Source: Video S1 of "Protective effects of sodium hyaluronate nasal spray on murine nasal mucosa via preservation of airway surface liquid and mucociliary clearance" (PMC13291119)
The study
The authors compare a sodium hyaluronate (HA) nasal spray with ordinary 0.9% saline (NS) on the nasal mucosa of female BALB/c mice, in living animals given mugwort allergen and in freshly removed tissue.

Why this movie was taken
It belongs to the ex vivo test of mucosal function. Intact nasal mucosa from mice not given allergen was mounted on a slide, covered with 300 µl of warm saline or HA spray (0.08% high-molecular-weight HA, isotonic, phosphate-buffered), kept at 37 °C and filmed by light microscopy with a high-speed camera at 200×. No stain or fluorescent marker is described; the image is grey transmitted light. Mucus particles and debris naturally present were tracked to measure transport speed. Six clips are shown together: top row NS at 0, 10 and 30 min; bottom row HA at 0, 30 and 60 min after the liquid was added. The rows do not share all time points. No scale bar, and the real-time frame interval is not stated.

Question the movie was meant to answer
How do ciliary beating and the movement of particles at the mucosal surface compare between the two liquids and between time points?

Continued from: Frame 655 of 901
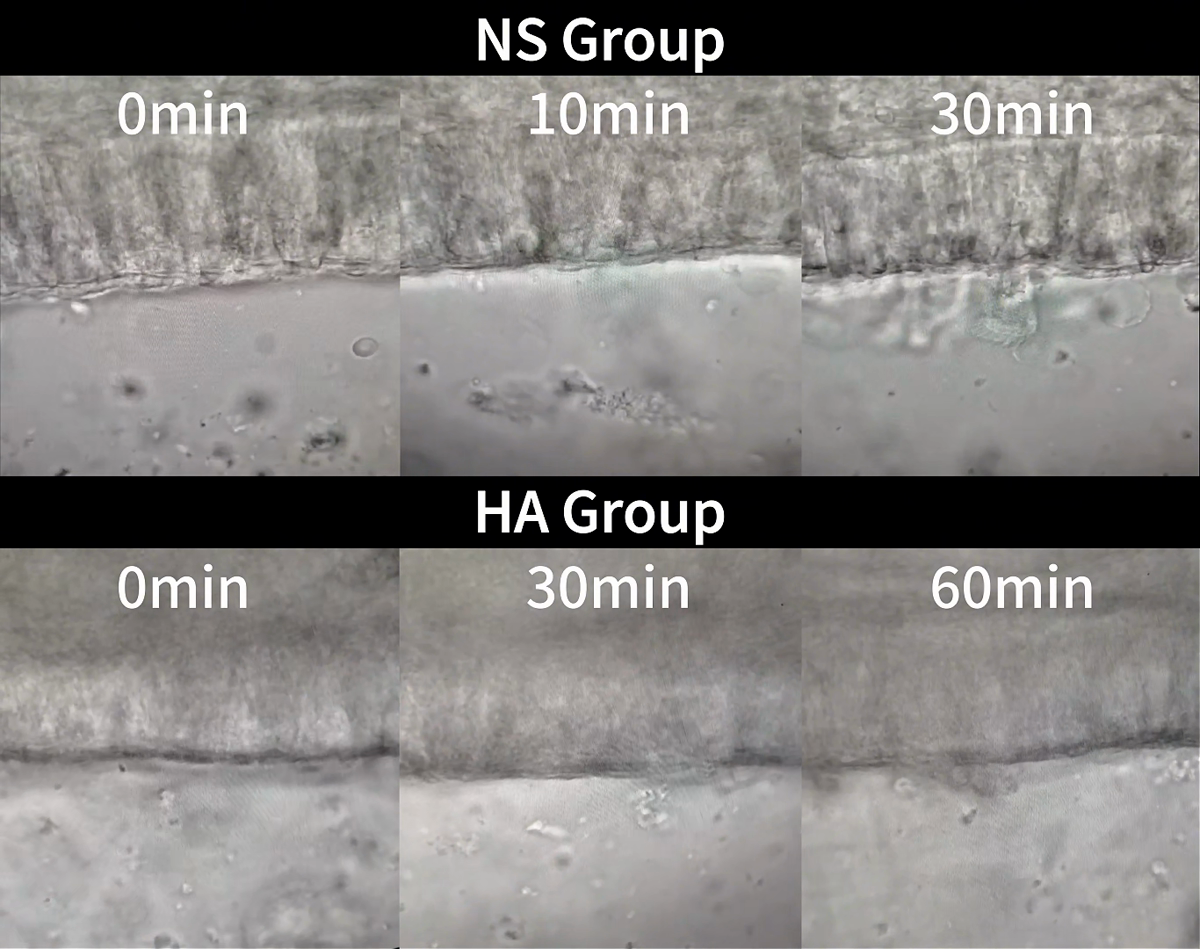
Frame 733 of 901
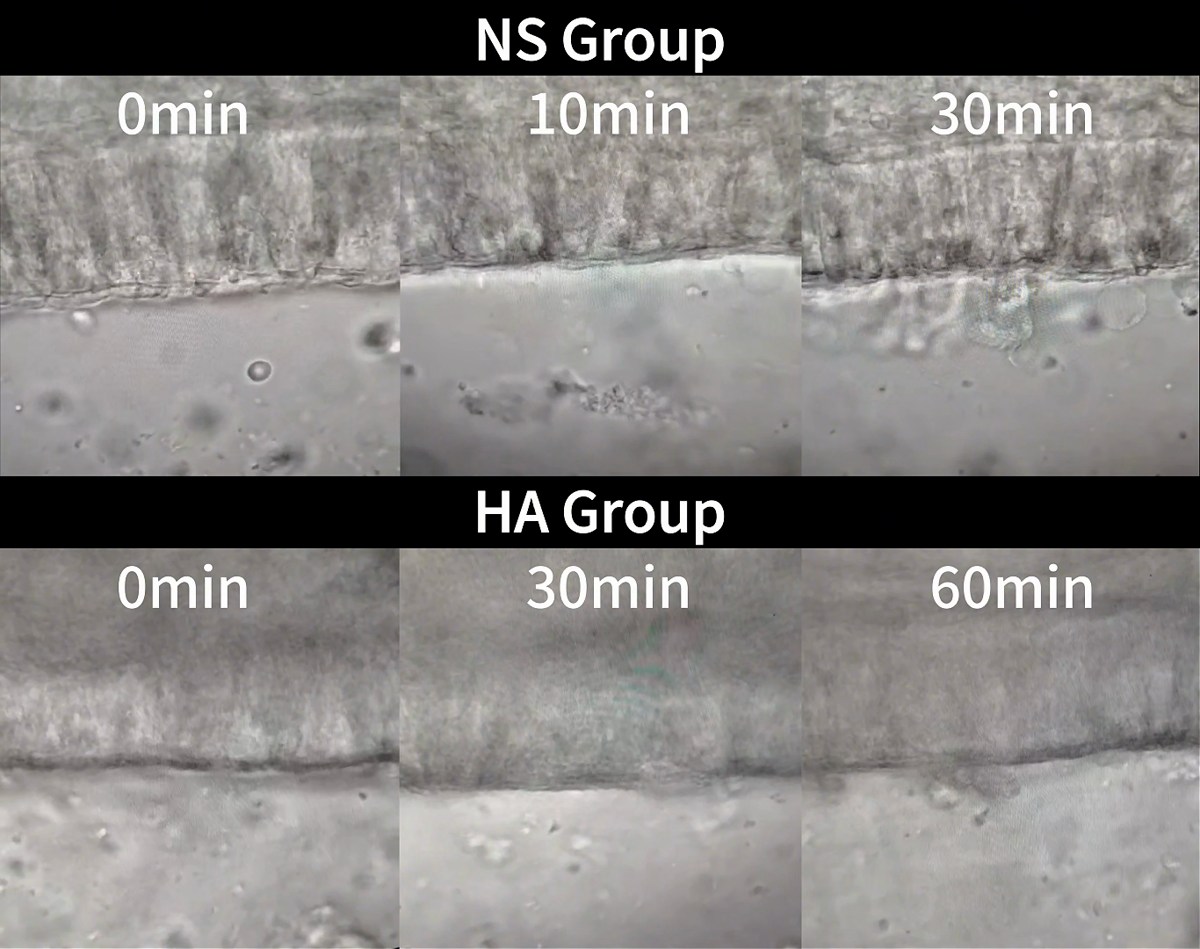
Freshly mounted epithelium in saline keeps up a continuous surface current: the ring-shaped body travels at a nearly even pace, as expected if many ciliary strokes average into smooth flow. It covers about one and a half times the distance of the mid-depth dark particles and nearly three times that of the deepest clump. Tissue and liquid also sink together, but this motion is across the border and cannot explain the stream along it. The bright border particle stays held.

In fresh HA, a dark clump beside the cells advances in steady steps while the deepest aggregate mostly changes focus, so surface drive continues.

HA at 30 min holds its pace. The granular clump near the border blurs as it travels on, while other debris close to the cells advances at much the same speed as before and the deepest debris stays still. The loss of a sharp outline is therefore a focus change, not a loss of flow.

In saline, near-border specks at 10 min run about twice as fast as the clump, whereas at 30 min free specks only creep and the bulges stay attached. HA at 60 min creeps, fastest beside the cells. Border flicker persists in all six clips.

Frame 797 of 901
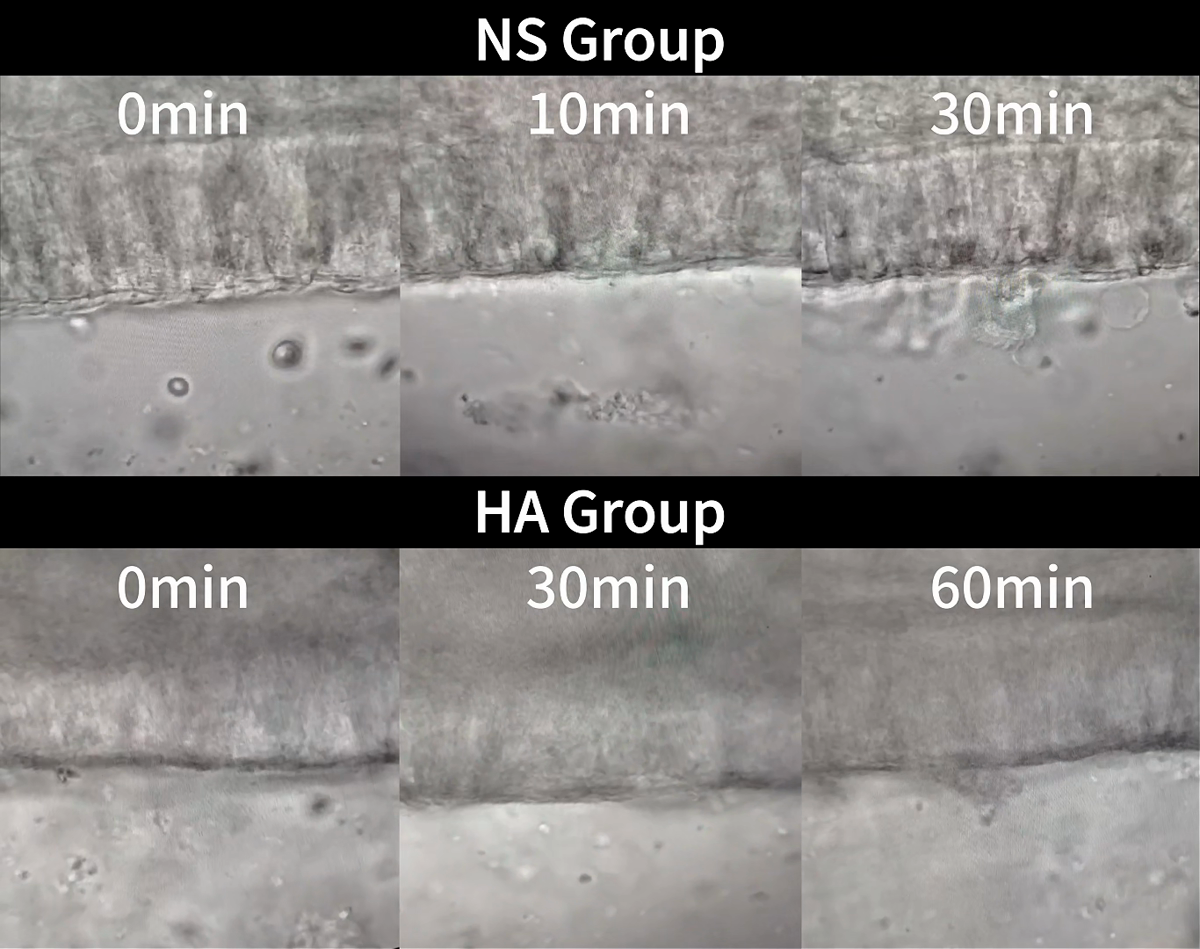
The freshly mounted epithelium in saline keeps its layered current. The large round body nearest the cells travels slightly farther than the ring-shaped body below it, and both move at least twice as far as the mid-depth and deepest debris. More dark bodies follow along the same route, so surface drive persists; the brief slowing and recovery of both round bodies could reflect uneven flow or sample movement. The bright border particle remains held.

In fresh HA, a granular clump appears beside the cells, consistent with continuing supply to the surface stream, although focus changes make its path hard to follow.

At 30 min in HA, the tissue sinks and tilts and the loose bright aggregate fades from view, so its loss cannot be called clearance. Relative to the cells, though, smaller debris near the border still moves about three times as fast as material deeper down, and the deepest stays still, so pumping continues. At 60 min, a granular patch stays fixed at the border, probably adherent mucus or debris, while the elongated clump creeps toward it and small specks pass more quickly. In saline, the 10 min clump creeps slowly and the 30 min bulges stay put while free specks inch along.

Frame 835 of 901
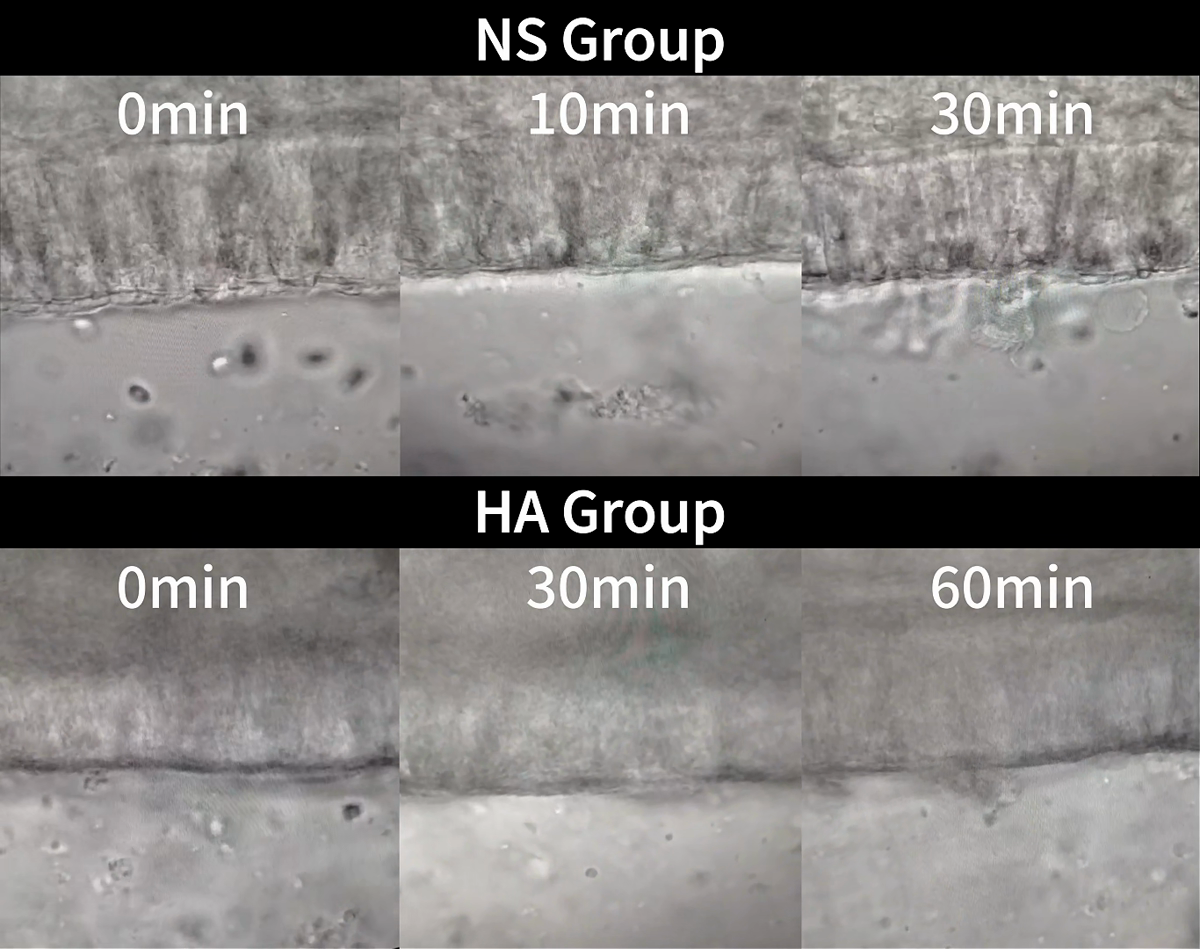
The freshly mounted epithelium in saline keeps its current going, though the profile near the cells is flatter now. The ring-shaped body and the dark bodies around it travel almost equally far, about twice as far as the blurred, deeper material. A bright body separates from the large round one and runs ahead, nearly twice as far; the two may be particles that overlapped, or one loose aggregate pulled apart by shear. The ring also turns into a tilted oval, as a tumbling disc such as a red blood cell would. The bright border particle stays held.

In fresh HA, the border clump, the dark body and a granular clump well below them all advance by similar amounts, while the deepest aggregate moves less. Flow therefore continues, but without the strong near-surface lead seen earlier, so bulk drift may contribute here.

At 30 min in HA, the tissue and its nearby particles rise together, but particles near the border also advance along it, more than twice as fast as those deeper down and past still debris deepest of all. At 60 min the elongated clump reaches the fixed granular patch and slows beside it. The 30 min saline bulges stay attached and the 10 min saline clump creeps. The flicker of all six borders continues at its earlier pace.

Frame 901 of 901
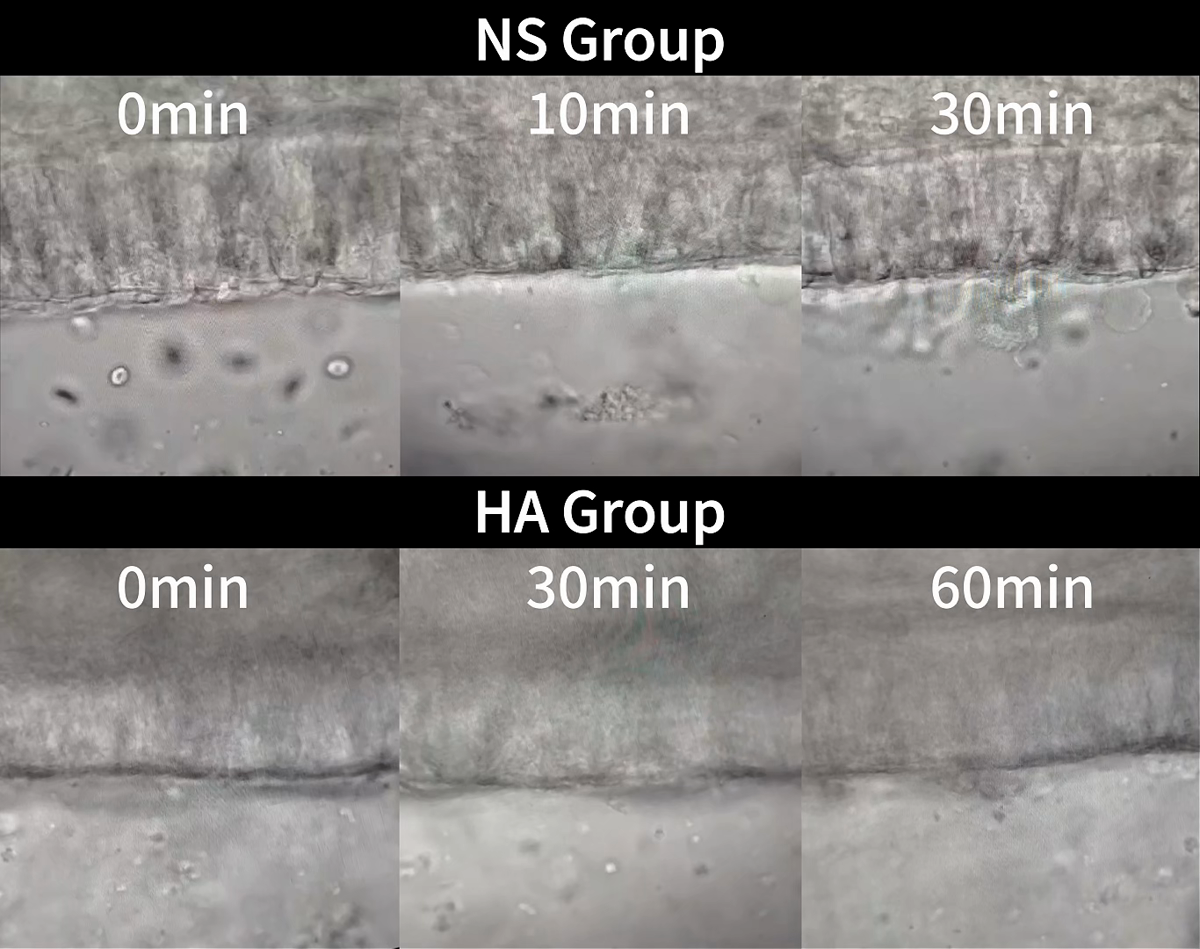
The freshly mounted epithelium in saline ends the movie still moving its liquid. The bright body covers about a third more distance than the ring and dark bodies, which travel almost equally far; a second bright body then enters and keeps pace with the first. The ring has turned into a dark rod, consistent with a disc seen edge-on. Deeper debris moves about two-thirds as fast, so some bulk drift may add to ciliary drive, while a bright particle at the border stays held.

In fresh HA, the dark body leaves along the tissue and the granular clump advances clearly farther than the deepest aggregate, so the depth gradient is visible again.

At 30 min in HA, particles creep steadily along the tissue, faster near the border than deeper, as the border rises slightly; transport is slower than earlier but still graded. At 60 min, the border patch loses definition with little displacement, so focus change is likelier than clearance, and small specks still pass near the cells. In saline, the 10 min clump only creeps and the 30 min bulges remain attached.

Overall, transport is clearest in both fresh preparations and weaker later. The border flicker slows in the same order within each liquid, from about four or five to six to thirteen frames per cycle in saline at 0, 10 and 30 min, and from about five or six to eight to eighteen in HA at 0, 30 and 60 min. Individual cilia remain unresolved, but slower beating is a likely cause of the slower transport.

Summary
Motile cilia on airway epithelium normally push surface liquid and mucus along the tissue. Individual cilia are unresolved here, but rhythmic flicker confined to the apical border reports their beating; frequency analysis of such brightness changes is a standard readout (PMC3607980). In fresh saline, the epithelium probably drove flow throughout frames 1–901: near-border particles usually moved fastest, although the profile flattened after about frame 797. Fresh HA also carried material along its surface, including a large aggregate (frames 323–449).

In saline at 10 min, specks near the border kept about a quarter of the fresh speed, ahead of a slowly turning clump. At 30 min the bulges and sphere stayed attached and most free specks only crept, although one faint body appears to slide faster beneath the border (frames 211–317). The border still rippled there, so slow beating moved little liquid.

HA at 30 min kept a graded surface current throughout, at about a third of the fresh HA speed, while the deepest debris stayed nearly still. The tissue drifted against this flow, which disguises it. HA at 60 min showed slow creep, fastest near the cells.

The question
The movie answers both parts in relative terms. The flicker period lengthens from about 4–5 frames (perhaps undersampled) to 6 and then 13 in saline at 0, 10 and 30 min, and from about 5–6 to 8 and 18 in HA at 0, 30 and 60 min. Near-border transport falls in the same order within each liquid. At the only shared later time, 30 min, HA beats roughly one and a half times as fast as saline and moves near-border particles several times faster. By 60 min HA has slowed markedly too, and saline has no 60 min clip. This favours HA at 30 min, but it rests on one clip per condition, with no scale or frame interval, and assumes equal camera and playback rates. Nor does it isolate HA itself: in mouse trachea, 0.9% saline alone rapidly impaired ciliary motility, whereas adding potassium preserved it for two hours (PMC13564408), so the spray's buffer or ions could explain the difference.

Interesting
First, saline at 30 min still beats but transports little (frames 1–901). Slow beating, poor coordination, or bulges blocking the flow could each explain this; confidence in the beating is high, in the cause low. High-speed imaging of cilia alongside tracer beads, with plain saline compared with the spray's buffer without HA, would separate them.

Second, pale bulges and a thin-walled sphere persist at that surface (frames 1–901). They could be cell swelling, blebs or mucus. Attachment is well supported; identity and a saline effect are not, because HA could hide similar bodies by softer focus. Membrane, mucin and viability dyes, following one site in each liquid, would test this.

Third, fresh saline carries particles past a bright particle held at the border (frames 1–901). Local mucus tethers could retain debris despite strong flow. I am confident it is held, but unsure why. Mucin labelling, mucolytic treatment and inert beads could separate mucus from adhesion or a patch lacking cilia.

